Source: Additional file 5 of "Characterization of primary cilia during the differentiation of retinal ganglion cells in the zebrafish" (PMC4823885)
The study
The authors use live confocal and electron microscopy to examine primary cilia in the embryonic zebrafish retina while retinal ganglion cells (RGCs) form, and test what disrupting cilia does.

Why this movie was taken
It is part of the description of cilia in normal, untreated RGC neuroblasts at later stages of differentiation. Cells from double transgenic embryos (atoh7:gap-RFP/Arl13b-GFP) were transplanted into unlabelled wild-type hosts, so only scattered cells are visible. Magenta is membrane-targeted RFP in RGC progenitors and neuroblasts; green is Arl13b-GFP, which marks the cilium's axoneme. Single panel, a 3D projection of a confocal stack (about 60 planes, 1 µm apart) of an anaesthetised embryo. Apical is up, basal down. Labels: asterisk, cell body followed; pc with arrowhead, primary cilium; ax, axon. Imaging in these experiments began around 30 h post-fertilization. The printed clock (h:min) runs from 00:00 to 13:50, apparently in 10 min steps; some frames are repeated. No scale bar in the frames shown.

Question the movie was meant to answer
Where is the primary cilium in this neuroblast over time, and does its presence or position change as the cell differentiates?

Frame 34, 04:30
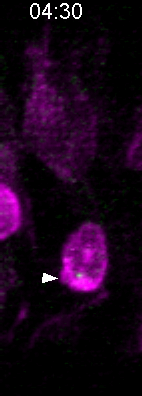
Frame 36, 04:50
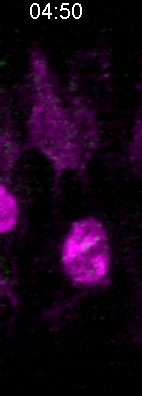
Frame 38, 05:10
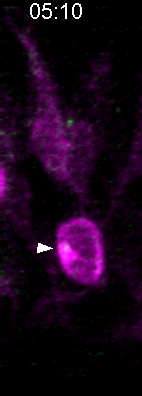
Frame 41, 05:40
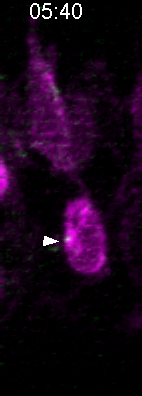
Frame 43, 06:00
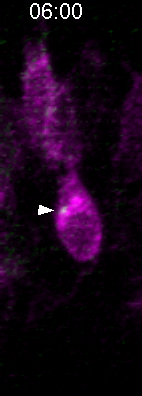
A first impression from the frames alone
Cilium and patch change their angle relative to the axon exit, which argues against simple rotation of the soma. The notes could not exclude soma rotation. The axon gives an internal landmark. Seen: at 00:00 the cilium lies roughly opposite the axon exit; at about 02:20-04:30 both lie in the basal half; by 07:50 they are opposite again, while the axon keeps leaving the basal side. Rigid rotation would carry the axon base with the cilium. Inference: the centrosome with associated membranes probably moves within the cell, away from and back to the pole opposite the axon, or the nucleus turns within a fixed cortex. Projection hides depth, so the true 3D angle is unknown.

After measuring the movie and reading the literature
Cilium swings toward the axon and back
In one young retinal neuron (1 of 1 measured) the cilium shifts, as seen in flat projection, from the side opposite the axon towards the axon side and back while the axon stays at the bottom; the source paper already reports this wandering, and a turning of the whole cell is made less likely but not ruled out.

A newborn retinal ganglion cell inherits an axis from the epithelium: centrosome and cilium at the apical end, axon at the basal end. The first reader used the axon as an internal landmark to ask whether a wandering cilium reflects a turning cell or a moving organelle. The tests that would settle this, a 3D angle and nuclear, centrosome or cortical marks, cannot be run on these projections.

The observation holds in the one cell measured. In 21 frames where the authors mark the cilium, it starts opposite the axon (143-170 degrees at 00:00-00:20), comes to the axon half (median 48 degrees, 02:20-04:40) and goes back (136, then 166 degrees by 07:50), while the axon keeps leaving the basal side. The 7 basal and 10 later frames do not overlap. The excursion is ragged: the cilium is on the axon side in 6 of 7 basal frames, below 50 degrees in 4, and at 105 degrees in one. The spot is weak at 02:20 and 03:30 and unresolved at 00:50 and around 06:40, so the track has gaps. An RFP-rich patch follows loosely (Spearman 0.81), but is 14 pixels away at the start and on the wrong side at frame 27.

The interpretation is partly supported. For a rigid cell to hide the change in cilium-axon distance, 45-68 pixels must lie in depth. That exceeds the soma's short axis (43-52 pixels) in 15 of 15 central estimates, but in only 4 of 15 once placement error is allowed, and never the soma's long axis. Simple rotation is therefore less likely, not excluded. Centrosome movement and a nucleus turning inside a fixed cortex cannot be separated. What the patch is, and what drives the movement, are untested.

It repeats in 0 of 3 other movies opened: those followed cells keep the cilium apical or in the apical half. A neighbour in MOESM2 has a broad basal green spot for a time, without a seen return, and is not counted.

The source paper already has the biology. It cites this movie for cilia that leave the apical side, move rapidly around the cell body and end at the base of the future dendrite. It shows this cell in Fig. 5e, plots matching intervals in Fig. 4, where 11 of 19 scored cells are non-apical at some time, and draws a circling arrow in Fig. 12. An earlier paper saw RGC centrosomes go basal and back without laminin. What is left is the axon as reference, a weak bound on rotation and a patch correlation, from one cell: a modest refinement.

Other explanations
1. Nucleus, or nucleus plus cytoplasm, turns inside a fixed cortex and carries the centrosome. For: fits all the angles. Against: nothing; no nuclear mark, untested. About 13%.
2. Rigid soma rotation or tilt seen in projection. For: depth is lost, part of the axon runs under the soma, and the depth test is decisive in only 4 of 15 comparisons. Against: central estimates in 15 of 15 and the fixed axon exit; the axon would have to leave the front or back face. About 10%.
3. Cilium disassembles and a new one forms elsewhere. For: GFP undetected at 00:50 and 06:20-07:10. Against: consecutive visible frames (33-35, 38-44) show moves of 2-15 px and the patch is apical through the second gap. Regrowth on a moving centrosome fits the best explanation. About 6% as sole cause.
4. Axon base slides or the soma deforms, shifting the centroid. For: the soma flattens at 00:50 and lengthens later; the axon attachment is ambiguous in about frames 38-41. Against: the cilium-axon distance, which does not use the centroid, changes the same way (0.35-0.64, then 0.65-0.98 of soma length). About 4%.
5. RFP bleed-through mistaken for a cilium. For: G-R slope about 0.1-0.25; spot weak at 21, 27 and 28. Against: compact spots at 25 and 33-35 exceed it. About 2%.

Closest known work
Nearest: PMC4823885 (source, opened): same cell, same relocation. Left as new: only the axon as reference, a non-decisive bound on rigid rotation, and the patch correlation in one cell.
PMC3087191 (opened): in zebrafish RGCs lacking laminin a1 the centrosome falls into the soma, goes basal and back up apically; in cultured RGCs with axons it moves around the soma with no quadrant bias relative to the axon base (n=33). Same: centrosome position uncoupled from the axon base. Differs: wild-type RGCs in vivo had static apical centrosomes; marker is Centrin.
PMC1636330 (opened): centrosome stays at the apical process tip in 20 of 20 RGCs while the axon extends opposite. Differs: covers process retraction, an earlier phase.
PMC7252506 (abstract only): Arl13b particle moves to the soma in chick neural tube neurons.

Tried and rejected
The first segmentation merged the soma with its neighbour from frame 55 on, so angles stop at 07:50. Automatic axon detection failed in several frames (for example 11, 13, 15, 42, 46, 47, 51, 52) by picking a second process or protrusion; 13 frames were set by eye. GFP peaks without an arrowhead (for example 12, 18, 36) were not used as cilium positions; at 18 and 36 they would have read 160 and 129 deg inside the basal period. The MOESM2 neighbour was tested as a second example: spot G about 45-118, z about 5-8 in most of frames 25-42, then nothing above background; it is broad and no return was found. Not run: shuffled or step-by-step test of patch against cilium; measured angles in the other movies.

